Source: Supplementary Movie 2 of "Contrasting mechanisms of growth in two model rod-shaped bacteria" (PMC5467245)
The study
The authors film fluorescently tagged MreB-family proteins (bacterial actin homologues associated with the machinery that builds the sidewall) in Bacillus subtilis and Escherichia coli growing in different media, and use particle tracking to ask how cells adapt sidewall synthesis to growth conditions.

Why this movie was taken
It gives example cells for one B. subtilis MreB isoform, Mbl. Live, exponentially growing cells express Mbl-GFP from the native locus as the only copy. Left, labelled LB: nutrient-rich medium. Right, labelled S: nutrient-poor medium. Greyscale brightness is GFP signal, imaged by TIRF microscopy, which lights only roughly the bottom third of the cell, nearest the coverslip. Cells lie on agarose pads at 37 °C. Exposure 100 ms, one frame per second for about 2 min; printed clock is min:s. The last frame (clock 02:01) is a maximum intensity projection of the movie, not a time point. No scale bar; original camera pixel 64 nm, but the movie may be rescaled.

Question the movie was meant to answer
How is Mbl distributed at the cell surface, does it move and in what way, and does this differ between the two media?

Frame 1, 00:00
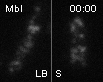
Mbl is one of three MreB-family actin homologues in *B. subtilis*. From other work, these proteins polymerise with ATP into short filaments on the inner face of the membrane and associate with the Rod complex, including the glycan polymerase RodA, class B transpeptidases such as PbpH [PMC7468405] and MreC/MreD, which inserts new peptidoglycan into the sidewall. Wall synthesis itself is thought to drive these assemblies around the cell circumference, at about 40 nm/s for MreB [PMC11208587], so the rod lengthens without widening. A cell growing faster in rich medium must build sidewall faster, and could do so with more active complexes, faster ones, more productive ones, or a mix. Filming Mbl-GFP in LB and S probes the first two.

At this moment Mbl sits in discrete, uneven patches along the sidewall in both cells, with no continuous helix spanning the length. In the LB cell, one strong assembly lies across the width, with weaker patches along the rest of the rod; in the S cell, patches cluster toward both ends, with an isolated spot between them. Neighbouring filaments probably merge within the resolution limit, so a patch need not be one filament. Only the coverslip-facing wall is seen, and a single frame cannot show movement or whether a patch is actively synthesising.

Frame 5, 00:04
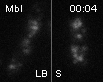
Mbl assemblies are already moving in both media, mainly across the cell's width, as expected if they travel with the wall-building machinery around the circumference. In the S cell, the isolated mid-cell spot shifts steadily sideways, with little displacement along the cell. Near one end, two patches from opposite sides converge and become indistinguishable within four seconds. Opposite movements in one cell argue against simple drift or a rigid, rotating Mbl scaffold; assemblies probably move independently along separate, nearly transverse paths.

The LB cell shows similar behaviour: two neighbouring mid-cell patches shift in opposite senses, and the strong transverse signal narrows toward one side, so it was probably several overlapping assemblies rather than the single one noted earlier. The faint spot at its far end nearly vanishes, through disassembly or by leaving the illuminated layer. Convergence could mean filaments passing within the resolution limit rather than fusing. Four seconds is too short to compare speeds between media.

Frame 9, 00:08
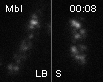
Mbl assemblies keep crossing the coverslip-facing wall, and the S cell now shows one apparently arriving from around the side. A spot barely detectable at the cell margin at 00:04 brightens over four seconds while moving inward, as expected if it is carried around the circumference into the illuminated layer, although filament growth could add to the brightening. The neighbouring mid-cell spot continues in the same direction at a similar slow pace, whereas a patch nearer the opposite end extends the other way. Direction therefore seems to be set for each assembly, and neighbours can share it by chance.

Crowded patches also reorganise. The rounded cluster near one S-cell pole resolves into two adjoining foci, and the LB cell's end patch separates into two, probably because overlapping assemblies move apart, though filament breakage is possible. LB mid-cell signal stays dim and changes from second to second, so these paths cannot be followed well enough to compare speeds.

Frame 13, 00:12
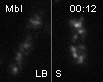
Mbl assemblies keep passing through the illuminated strip of wall, and one clear transit can now be followed in the LB cell. Of the two foci near its far end, one moves outward and fades near the cell margin, while the other follows in the same direction and takes its place. This ordered replacement fits assemblies carried around the circumference out of the illuminated layer, although disassembly could also remove the first. Their shared direction could be chance.

The S-cell mid-cell spot likewise dims as it approaches the margin, while the one that arrived from the opposite side brightens and continues inward. At the cell's lower end, the transverse band breaks up: a focus resolves near one margin and the remainder becomes compact, probably because overlapping assemblies separate.

The strong LB patch dims and spreads across the width. If the pixels are unscaled, the following LB focus crosses at more than 60 nm/s between 00:08 and 00:12, against about 35 nm/s for each of the two S spots. That is a clear contrast, but so few tracks cannot yet establish a medium difference.

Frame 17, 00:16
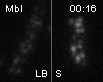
Mbl assemblies keep sweeping across the wall, and the S cell now shows one following another. The spot that came in from the margin moves slowly inward, covering about a sixth of the cell width in four seconds, while a second focus resolves behind it. A similar pair forms near the lower end, where a compact focus moves inward and another appears between it and the margin. These are probably separate assemblies carried on nearby tracks, though filament breakage could also produce such pairs. The former mid-cell spot fades almost completely by the opposite margin, as expected if it leaves the illuminated layer.

In the LB cell, the end focus widens across the cell and separates into two dimmer foci, so the assembly followed earlier was probably not a single one. Just inside it, another focus crosses the opposite way at roughly 60 nm/s, so LB neighbours also choose direction independently. Mid-cell Mbl becomes diffuse and the opposite patch condenses toward one side, then dims. Because signal falls along most of the LB cell, bleaching or a focus shift may contribute, so this fading cannot be read as faster turnover in LB.

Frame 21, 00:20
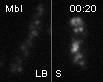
Mbl assemblies on opposite courses meet in the S cell, and their signals merge. A focus in the lower half, which had sat close to one margin since the first seconds, starts inward while a weaker focus from across the cell moves toward it. Within about two seconds they bridge, and by 00:20 they form one bright patch. This is probably filaments on closely spaced tracks overlapping within the resolution limit, so the brightening need not mean new polymerisation. Near the upper pole, the separate marginal focus also joins the polar cluster. Just below, the spot that entered from the margin and the one following it travel the same way and drift slightly apart, as expected if each is driven independently. A faint focus at the lower end brightens while moving inward, probably another arrival from around the side.

In the LB cell, a focus emerges at the previously dim upper end, while one nearer the lower end is largely lost within a second, by disassembly or by leaving the illuminated layer. Gains alongside losses make bleaching alone a poor explanation for the earlier dimming, though uneven focus remains possible. The media still cannot be ranked by speed.

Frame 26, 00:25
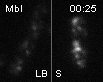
Mbl assemblies that overlapped in the S cell now separate again, which supports the earlier reading that they pass close together rather than fuse. The bright mid-cell patch resolves within about three seconds into two foci, and the lower one moves across the cell while the upper stays near the margin it came from. At the upper pole, the opposite happens: signal on one side shifts across and condenses with its neighbour into one compact patch, probably by overlap, since the vacated side dims as the patch brightens.

The two foci just below travel the same way at a similar slow pace, crossing perhaps a fifth of the visible width in five seconds, while faint signal appears behind them near the margin. The lower mid-cell focus moves against them, so the whole cell is not simply shifting.

In the LB cell, signal at the upper end fades again and one mid-cell focus is lost while another emerges beside it. Its lower-end focus dims and returns within two seconds, too ambiguous to call motion or turnover.

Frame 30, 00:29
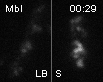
Mbl assemblies on neighbouring tracks move in opposite directions in the LB cell too, and one can now be followed clearly. The lower of two mid-cell foci shifts steadily across the tilted rod, covering about a third of its visible width in four seconds with almost no lengthwise movement. Meanwhile signal in the adjacent patch shifts the opposite way. That path fits circumferential transport and is hard to explain by cell drift. The focus is somewhat faster than the S foci noted earlier, but one track is no medium comparison. The LB lower-end focus dims abruptly, leaving weaker signal, by disassembly or exit from the illuminated layer.

In the S cell, the compact polar patch stretches across the width, dims and resolves into two parts, supporting overlap rather than fusion. Of the two foci below, one fades at the margin while its neighbour barely moves. The mid-cell zigzag arises as separate patches spread and touch, so it is probably not one continuous, helical filament.

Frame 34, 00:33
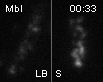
Mbl assemblies that briefly formed the mid-cell zigzag in the S cell pull apart, supporting the earlier reading of overlapping filaments rather than one continuous helix. The upper patch shifts toward one margin while the lower patch moves toward the other, opening a dim gap between them. The compact lower-end focus moves slightly across the cell and brightens. Near the upper pole, the two parts of the stretched patch become separate, dimmer foci, while a faint signal at the margin below sharpens into a focus, probably an assembly entering from the side or a filament growing there.

In the LB cell, a focus near the margin of the upper patch moves inward over about three seconds, brightening with little lengthwise movement, again fitting transport around the circumference. The focus followed earlier dims near the opposite margin, by leaving the illuminated layer or disassembling. At the lower end, one focus fades as its neighbour shifts outward and becomes compact. Both cells show slow transverse motion, but the speeds still cannot be ranked.

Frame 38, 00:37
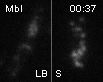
Mbl assemblies in the LB cell converge across the wall. Two mid-cell foci, clearly separate at 00:34–00:35, draw together from opposite sides and by 00:37 form one short band across the tilted rod, as expected for filaments approaching on nearby circumferential tracks. The upper patch also loses its distinct foci and becomes a broad signal stretched along the cell. That is probably several assemblies lying side by side at successive positions along the rod, since they blur together within a few seconds, too fast to require one long lengthwise filament. The lower-end focus largely fades within about two seconds, by disassembly or by leaving the illuminated layer.

In the S cell, the marginal focus that appeared by 00:33 sharpens but barely moves, so filament compaction or growth may contribute as much as entry from the side. The patch above it spreads toward the opposite margin. Around mid-cell, signal fills the gap that had opened, restoring the zigzag; this repeated parting and joining again favours transient overlap over a stable helix.

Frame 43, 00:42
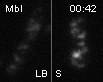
Mbl completes the longest transit so far in the S cell. The bright mid-cell assembly that left one margin at about 00:18 reaches the other by 00:42 and fades there, having crossed roughly 0.7 µm at a steady 30 nm/s with almost no lengthwise movement. That is what processive, synthesis-driven transport out of the illuminated layer should look like. Behind it the zigzag regroups: two foci draw together across the wall and form one bright compact patch by about 00:40. Overlap probably explains most of the brightening, though filament growth could add to it. The marginal focus that barely moved before 00:37 now brightens and broadens inward, making entry from the side more likely, but its outer edge stays lit, so another assembly may be following it. Just above, one patch drifts toward the far margin while a neighbour at that margin moves slightly inward, again suggesting independent directions. The lower-end focus spreads into a dim arc.

In the LB cell, the lengthwise upper patch breaks up into a dimmer, more transverse band, supporting several side-by-side assemblies rather than one long filament. The mid-cell band shifts across the rod and dims. Near the lower end, one focus fades as another appears closer to mid-cell within about a second, probably replacement rather than lengthwise travel.

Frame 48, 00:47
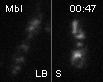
Mbl assemblies on neighbouring tracks come into register in both cells, giving brief lengthwise bars. Near the S cell's upper pole, signal on the far side moves across and condenses into the adjacent patch by 00:46. A second later this patch and the one below join as a straight bar along the rod. That is probably separate assemblies lined up at successive positions along the rod, since the bar forms too quickly to need one lengthwise filament, though brief filament growth could contribute. The LB upper patch likewise regains the lengthwise shape it lost by 00:42.

Other assemblies continue across the wall. In the LB cell, the lowest focus crosses at about 65 nm/s, condensing by 00:45 before splitting into two weak foci. The small S mid-cell focus, which had waited near the margin for several seconds, moves back inward at about 30 nm/s. Signal had reached that spot from the opposite side, so the assembly may have reversed, as single MreB filaments often do in other work [PMC11208587], though a new arrival would look the same. The brightest S patch only creeps, at roughly 15 nm/s, and widens slightly; it may be slow or a sum of overlapping assemblies.

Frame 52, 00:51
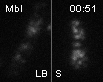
Mbl assemblies that had lined up along the S cell now leave register, supporting the earlier view that the lengthwise bar was not one filament. The bar resolves into two foci within about a second. By 00:51 both have shifted inward, the upper one spreading across the width, while the patch below and the small mid-cell focus move the opposite way. These opposed, mostly transverse shifts rule out simple cell drift and fit assemblies driven independently around the circumference.

The brightest S patch widens and breaks into several dimmer foci, so its earlier slow creep may reflect overlapping assemblies whose movements partly cancelled. A focus also sharpens near the lower pole within about a second, too abruptly to tell assembly from entry.

In the LB cell, the upper bar condenses into one broad focus, while the lowest pair fades by disassembly, exit from the illuminated layer or local defocus. The next focus up shifts toward one margin at about 40 nm/s, leaving weak signal behind. Enough directed paths have now accumulated to hint at a ranking: about a dozen LB tracks have a median near 55 nm/s, against about 30 nm/s for half a dozen in S.

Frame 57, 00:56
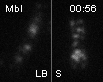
Mbl assemblies on neighbouring S-cell tracks now pass one another in opposite directions, giving some of the cleanest evidence so far for independent circumferential transport. The second focus below the upper pole crosses steadily inward, covering about a quarter of the visible width in five seconds. The patch beneath it and the small mid-cell focus shift more slowly the other way, all with little lengthwise movement. For a rod a little under a micrometre wide, this implies roughly tens of nanometres per second. The uppermost focus spreads into two dim parts near opposite margins, probably separating assemblies. The foci of the large lower patch crowd together again as the one near the lower pole is lost, again suggesting transient overlap.

In the LB cell, the mid-cell focus moves straight across the tilted rod for about two seconds, brightens and compacts, then barely advances. It may have stalled, or overlapping assemblies may mask movement. The focus below dims and reforms, so replacement is as likely as travel.

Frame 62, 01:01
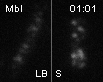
Mbl assemblies do not all keep moving steadily: near the S cell's upper pole, two now seem to slow or hold position. The second focus, which was crossing inward until 00:56, draws in its outer tail, becomes compact by 00:59 and then barely advances. This qualifies my earlier estimate, since the crossing may have included overlapping assemblies; a pause is equally possible. The focus beneath it, which had been crossing the other way since before 00:42, drifts slightly outward, mostly by 00:58, then hardly moves. The uppermost focus instead creeps inward by about 100 nm as its dimmer partner fades, while the mid-cell focus stretches obliquely, breaks into weak parts and is nearly lost, probably by disassembly, with exit from the illuminated layer less clear.

The large S patch opens into an arch with separate foci, and signal strengthens near the lower pole, again favouring crowded assemblies over one structure.

In the LB cell, the strong upper focus dims and spreads obliquely, and a weaker focus resolves toward the upper end. The mid-cell focus blurs, then a dimmer one forms nearer the margin, by travel or replacement, while the lower focus compacts, then widens without clear net movement.

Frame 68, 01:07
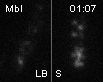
Mbl now shows both behaviours side by side: one LB focus travels while two S foci stay nearly still. The lowest LB focus becomes compact by about 01:03, then shifts obliquely, roughly 180 nm across the tilted rod and 100 nm along it by 01:07. The lengthwise part is too large for a purely circumferential path, so a neighbouring assembly brightening beside it may contribute. Elsewhere in that cell Mbl turns diffuse and the upper foci almost vanish. Bleaching alone would not spare the lowest focus, so exit, disassembly or uneven focus probably contributes.

Near the S cell's upper pole, the uppermost focus creeps about 100 nm inward until 01:05, then stops, while the other two stay within about 60 nm across the cell for all six seconds. Moving S assemblies would cover about twice that, so a true pause is more likely than I could say at 01:01. In other work, single MreB filaments sit still for about a fifth of the time and may then lack active synthesis [PMC11208587]. Faint signal appears beside the third, possibly a new arrival. The large lower patch's arch closes as its parts crowd toward the midline and touch, again probably overlap.

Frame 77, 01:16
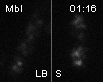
Mbl assemblies that held still near the S cell's upper pole now go separate ways, so their arrest looks temporary for at least one of them. The second focus resumes slow movement, drifting outward by perhaps a sixth of the visible width over nine seconds, slightly toward the pole, and dimming. The third fades almost in place, mostly by 01:13. That fits disassembly better than transport, although it lay close enough to the margin that exit is possible. Its faint neighbour briefly strengthens, then weakens. Signal appears above the second focus and merges with the uppermost one into an oblique patch by 01:16, probably new or arriving filaments overlapping it. The large lower S patch separates into two main foci, which again argues against one continuous structure. Total S-cell signal has fallen to about half its 00:48 level, through bleaching, focus or less bound Mbl.

In the LB cell, the travelling focus dims around 01:10, and a compact one near the same place then barely moves. It may have stalled or been replaced. A fainter companion nearer the pole crosses toward the opposite margin by about a third of the width between 01:09 and 01:14, and a dim mid-cell focus crosses at a similar 50 nm/s or so, both faster than any S focus in this interval.

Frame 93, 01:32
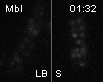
Mbl repopulates a nearly empty stretch of the S-cell wall, so the zones it occupies change within seconds. Between the two patches, faint signal at 01:24 sharpens into two foci by 01:29, one at the margin and one nearer the midline. They creep in opposite directions at 20–30 nm/s, with little lengthwise movement, as expected for independent circumferential transport. They brighten as they move inward, so filament assembly may contribute alongside entry from the side. Meanwhile the oblique upper patch opens out and disperses into dim foci, the lower patch subdivides, and the focus near the lower pole, almost still until 01:24, shifts across by perhaps a quarter to a third of the width.

The LB cell gives its clearest transit: a focus near the upper end appears at one margin at 01:16 and reaches the other by 01:25, at about 60 nm/s, with hardly any lengthwise movement. A mid-cell focus crosses more slowly, at about 35 nm/s, and fades toward the margin by 01:32, while one near the lower end crosses at about 40 nm/s. All three outpace the S foci, which favours faster Mbl in LB. LB signal recovers along the rod until about 01:27, then dims, so bleaching alone cannot explain its earlier loss; uneven focus or turnover must contribute.

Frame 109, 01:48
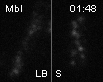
Mbl assemblies on adjacent S-cell tracks run in opposite directions for about ten seconds. One focus above mid-cell crosses steadily to the opposite side between 01:32 and 01:43, covering roughly 40% of the visible width, then slows near the margin. The brighter focus beneath moves inward the other way until about 01:40, merges with a neighbour, then dims near the midline as new signal appears at the margin behind it. If the pixels are unscaled, the first travels at about 35 nm/s and the second at about 20 nm/s.

By 01:48 the S foci form a chain that looks helical, but its parts arrived separately from opposite sides, so it is probably chance alignment. Meanwhile the focus near the lower pole fades outward by 01:40, and another appears across from it.

In the LB cell, a dim mid-cell focus crosses most of the visible width between about 01:32 and 01:43, at roughly 40–45 nm/s, and others cross the upper half at 50–60 nm/s in both directions, generally quicker than the S pair. The upper patch compacts by 01:40, then elongates; lower-end signal strengthens by 01:45. That recovery suggests turnover or a focus change.

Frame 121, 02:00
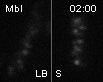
Mbl's helix-like chain in the S cell comes apart within about two seconds, supporting chance alignment of separate assemblies. Below it, the focus near the lower pole moves steadily inward, brightening and covering a quarter to a third of the visible width in 12 seconds. Its nearest neighbour moves the opposite way until about 01:54, then blends into a patch. These opposed paths fit independent circumferential transport, the first at roughly 25 nm/s. Higher up, a focus emerges near one margin by 01:54 and creeps inward, while the bright one across from it advances by only about 10 nm/s, so moving and nearly static assemblies coexist.

In the LB cell, the lower-end signal resolves into two foci that later dim, and a new mid-cell focus sharpens between 01:58 and 02:00, probably by assembly or entry, as the upper patch fades. Over two minutes both media show patchy, mainly transverse Mbl motion in both directions, but at different speeds: 33 directed LB tracks have a median near 45 nm/s, against about 23 nm/s for 22 in S. Roughly half of the tracks lasting seven seconds or more are directed in either cell. In this pair of cells, richer medium therefore goes with faster Mbl rather than an obviously larger moving share.

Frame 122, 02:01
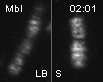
Over two minutes, Mbl assemblies together sweep most of the imaged sidewall in both media. This view combines each position's brightest moment, so the fuller coverage is accumulated visits, not a one-second burst of polymerisation. Sparse foci at 02:00 become nearly continuous signal across the rods, with several short transverse bands and no persistent helix, as expected if moving assemblies spread wall synthesis around the circumference. Brightness here does not measure dwell time or synthesis.

One narrow strip across the middle of the S cell stays almost free of Mbl throughout, probably a division site or the junction between two unseparated daughters, though a constriction lifting the wall out of the illuminated layer could contribute. My earlier S-cell "mid-cell" and pole labels may therefore span two daughters, and opposed motion across this strip would not be evidence from one cell. The clearest opposed pairs, at 00:51–00:56 and 01:32–01:43, both lie on the same side of it, so that evidence stands. The LB rod has shallower dips that may also be septa. The projection shows no clear difference in distribution between media, and it cannot compare speeds.

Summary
Mbl, a bacterial actin, forms membrane-bound assemblies that, in other work, move with the Rod complex as it inserts sidewall peptidoglycan. Here Mbl sits in discrete patches in both cells at 00:00 and starts shifting across the rods within four seconds. Neighbours take opposite directions, as with adjacent LB patches at 00:25–00:29 and S foci at 00:51–00:56 and 01:32–01:43, so each assembly is probably driven independently. Some cross nearly the whole visible wall: an S assembly at 00:18–00:42, an LB one at 01:16–01:25. LB assemblies move about twice as fast. Foci brighten or fade near the margins, probably by passing around the circumference, though assembly and disassembly could look the same. Meeting patches merge and separate (00:20–00:25), and zigzags or bars dissolve within seconds (00:29–00:33, 00:47–00:51), which argues against a stable helix. By accumulated visits, Mbl covers most of the imaged sidewall (02:01 projection), leaving one strip across the S rod nearly free. This would spread synthesis around the rod, though synthesis itself was not imaged.

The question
Distribution is clear: Mbl forms uneven, changing patches in both media (00:00, 00:20, 00:42), with no lasting helix. Movement is also clear, mainly across the rod and in either direction. The media differ in speed in these two cells: 33 directed LB tracks have a median near 45 nm/s (middle half 33–60) and 22 S tracks about 23 nm/s (19–29), if the pixels are unscaled; the roughly twofold ratio needs only that both panels share a scale. Moving share looks similar, about half of longer tracks. The companion GFP-MreB pair shows the same order (about 52 in LB, 33 in S). This agrees with other reports that MreB patch speed in *B. subtilis* rises with growth rate and medium richness [PMC8270655, PMC6355991]. One cell per medium cannot give a population value, and assembly density was not settled.

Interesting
First, faster movement in LB suggests that *B. subtilis* speeds up each machine when food is rich. Confidence is good for these cells, moderate beyond them. Tracking many cells across a nutrient upshift would show how quickly speed changes.

Second, a strip across the S rod stays almost free of Mbl while both flanks are visited (02:01). It may be a septum or junction between daughters that excludes Mbl; lifted membrane could also explain it. I am fairly confident of the gap, less so of its cause. A membrane dye plus labelled FtsZ would test this.

Third, some S foci hold nearly still (01:01–01:07) before one moves on, and another waits near a margin and then heads back inward (00:37–00:47). Pauses and reversals are common for single MreB filaments elsewhere [PMC11208587], but overlap or a new arrival could mimic both here. Confidence is moderate for pauses, low for reversal. Two-colour imaging with RodA in upright cells, following the whole circumference, would distinguish these.

Total Mbl signal also changes: the S cell loses about half after 00:48, while LB fades by 01:07 and partly recovers by 01:27. Bleaching, uneven focus and turnover cannot be separated without a uniform membrane marker.

